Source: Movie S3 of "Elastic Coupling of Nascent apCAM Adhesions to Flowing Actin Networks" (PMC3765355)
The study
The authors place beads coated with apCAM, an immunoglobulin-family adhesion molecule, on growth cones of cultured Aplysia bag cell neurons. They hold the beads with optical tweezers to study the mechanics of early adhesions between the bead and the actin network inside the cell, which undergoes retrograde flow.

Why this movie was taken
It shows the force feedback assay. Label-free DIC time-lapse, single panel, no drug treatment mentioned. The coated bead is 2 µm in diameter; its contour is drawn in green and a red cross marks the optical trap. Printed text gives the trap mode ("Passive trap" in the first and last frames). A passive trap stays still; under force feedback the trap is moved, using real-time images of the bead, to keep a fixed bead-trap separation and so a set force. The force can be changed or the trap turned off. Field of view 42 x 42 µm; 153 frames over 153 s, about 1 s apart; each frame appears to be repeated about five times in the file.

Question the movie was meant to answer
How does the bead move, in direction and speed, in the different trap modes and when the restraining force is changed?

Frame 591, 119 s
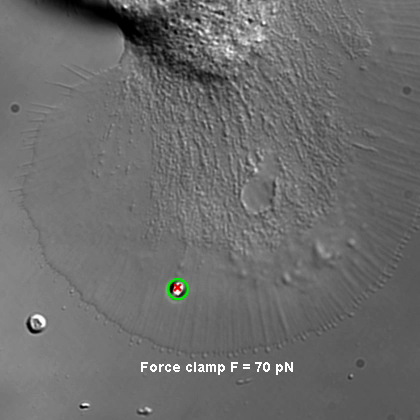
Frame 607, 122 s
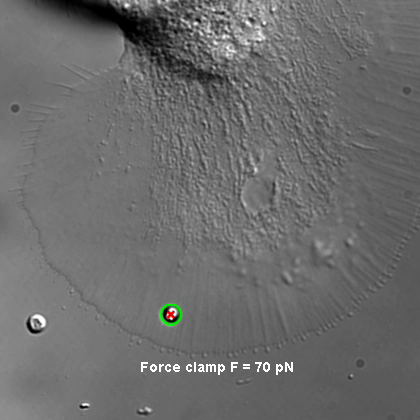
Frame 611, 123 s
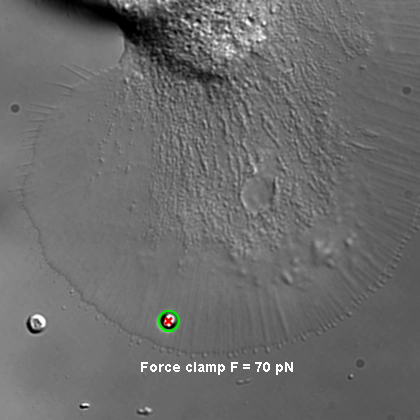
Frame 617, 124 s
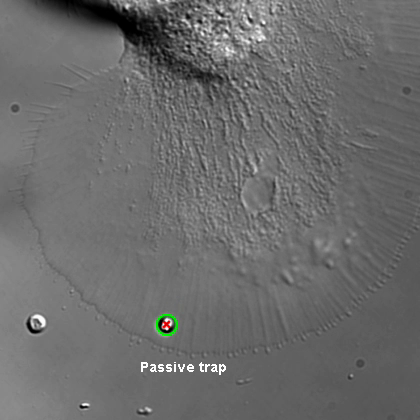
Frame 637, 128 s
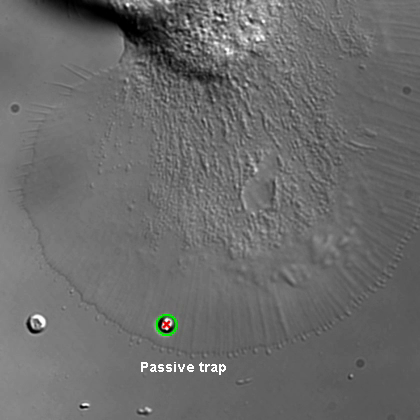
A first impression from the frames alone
Abrupt adhesion failure after long steady transport, with the bead collapsing into the trap before the trap runs outward. Seen: after more than 80 s of nearly uniform inward travel under a printed 70 pN, the bead stops, slips back about 0.1 µm at 116 s, then moves outward. At 118 s it has moved toward an almost unmoved trap, so the separation shrinks first. By 119 s trap and bead are both moving outward, and the trap ends where it began. Inference: this order suggests that the link failed first, rather than a trap reset tearing it off. The small slip without gradual slowing suggests load sharing and cascade failure among receptor–actin bonds. Failure occurs near the inner edge of flow, where actin networks of such growth cones are known to be disassembled, so loss of the actin anchor is as plausible as rupture of apCAM bonds.

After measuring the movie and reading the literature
A loaded bead suddenly loses its cell grip
A bead dragged inward across a nerve growth cone against a steady pull stalls, probably loses its grip, and is swept back to its start within seconds, a kind of event that the same paper describes and plots.

The bead is pulled inward by actin flow while the laser trap, following 0.52 µm behind, pulls outward. From 53 to 114 s it advances at 0.059 µm/s. Neighbouring features move at 0.33-0.58 px/s, 0.50-0.58 on the left flank; the bead's 0.57-0.59 is at the upper end. It therefore rides the network without obvious slip, as the paper concludes.

At 115 s the bead stops and slips outward by 0.08 µm. For two images it lies 0.11-0.14 µm behind its expected place, modestly beyond the largest steady residual (0.10 µm), with separation unchanged. In the next image the bead has moved 0.58 µm and the trap 0.27 µm outward. The first reader was right that separation collapses, wrong that the trap was almost still. At 118 s the bead lies outside the cross, so strict order cannot be shown at this sampling.

Rupture remains the better reading because of Movie S2, where a clamp retrieves one bead 19 times. In 12 of 19 it stayed coupled for 2.4-61 s, then returned suddenly; 7 gave way by the first sample. A fresh command is thus not required, but captions are not logs. Against the reading, Fig 4A ends with the same plunge at only 10 pN, the S3 trap departs from the clamp vector and stops exactly at its origin. A commanded return is not excluded.

Anchor loss is not supported. The bead ends near the organelle-rich zone, but flanking flow does not stop; it was slower further in and dropped one resolution step at 2 of 3 flanks afterwards. S2 failure rate shows no inward rise, with few events. Which layer broke cannot be seen without labels. Cascade failure rests on one small slip; in S2 the last step before failure was outward in 4 of 12 holds and inward in 8.

The paper was opened alongside the first measurements, not strictly after them. It reports linkage rupture, plots breaks and returns in Figs 1D, 2A and 4A, gives breakage forces in Fig 5G, and calls failure under load stochastic and catastrophic. The movement is real and ordinary for this assay; its cause in S3 is inferred. What is left is a modest reanalysis of dwell under the clamp. Interest is low.

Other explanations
1. Operator or software commanded a return (about 20%). For: exact origin, switch to passive, Fig 4A's plunge at 10 pN. Against: the bead stalled at constant separation first; S2 dwell under a standing clamp varies from 0 to 61 s. A command could itself have broken the link.

2. Local loss or weakening of actin near the transition zone, as the cause of the rupture (about 5%). For: the bead ended near the organelle-rich zone; flow is slower inward. Against: flow continues on both flanks. S2 failure rate per second: 0.223 below 3.3 µm (6 events, inflated because 5 were already returning), 0.049 at 3.3-4 (6), 0.055 at 4-5 (5), 0 at 5-6 (0), 0.037 at 6-9 (2). No rise inward, but these are distances from the trap start, one bead, few events.

3. Contact with a refractile strand inward of the bead, seen at the ring at 111-116 s: could add to the stall. It is near the bead from about 95 s with only slight slowing. Not excluded.

4. Tracking or encoding artefact (<2%): repeats give zero difference; the displacement is about 50 px.

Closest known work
PMC3765355 (opened, source; nearest): same bead, trap, rupture and return. Left as new: only dwell and position under the clamp, 12 holds of one bead in S2 plus one event in S3.
PMC3556026 (opened, keyword passages): fibronectin beads in traps, coupling to retrograde flow and escape; the passages read did not show outward failure under a moving clamp.
PMC5299216, PMC10733299, PMC8894357 (openings of abstracts only): bead transport by lamellipodial actin, elastic transient talin clutch, cooperative alpha-catenin-actin links; different coatings or systems.
Jiang 2003 and Nishizaka 2000 were seen only as citations in PMC3556026.

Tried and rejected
Order of bead and trap: unresolved at 1 s. Step lag correlation in the steady phase gave no clear delay. Transition-zone clustering: no inward rise in S2, but 19 events, one bead, every third frame decoded. General pause before failure: 4 of 12 outward last steps, so not general. S1 tracking failed. Shed-remnant test: weak. S4-S6 movies not opened: by caption two animations and stationary traps. My first version miscounted the S2 holds as 9/1/9; the output of a check gives 11 of at least 4.9 s, 1 of 2.4 s and 7 at zero.

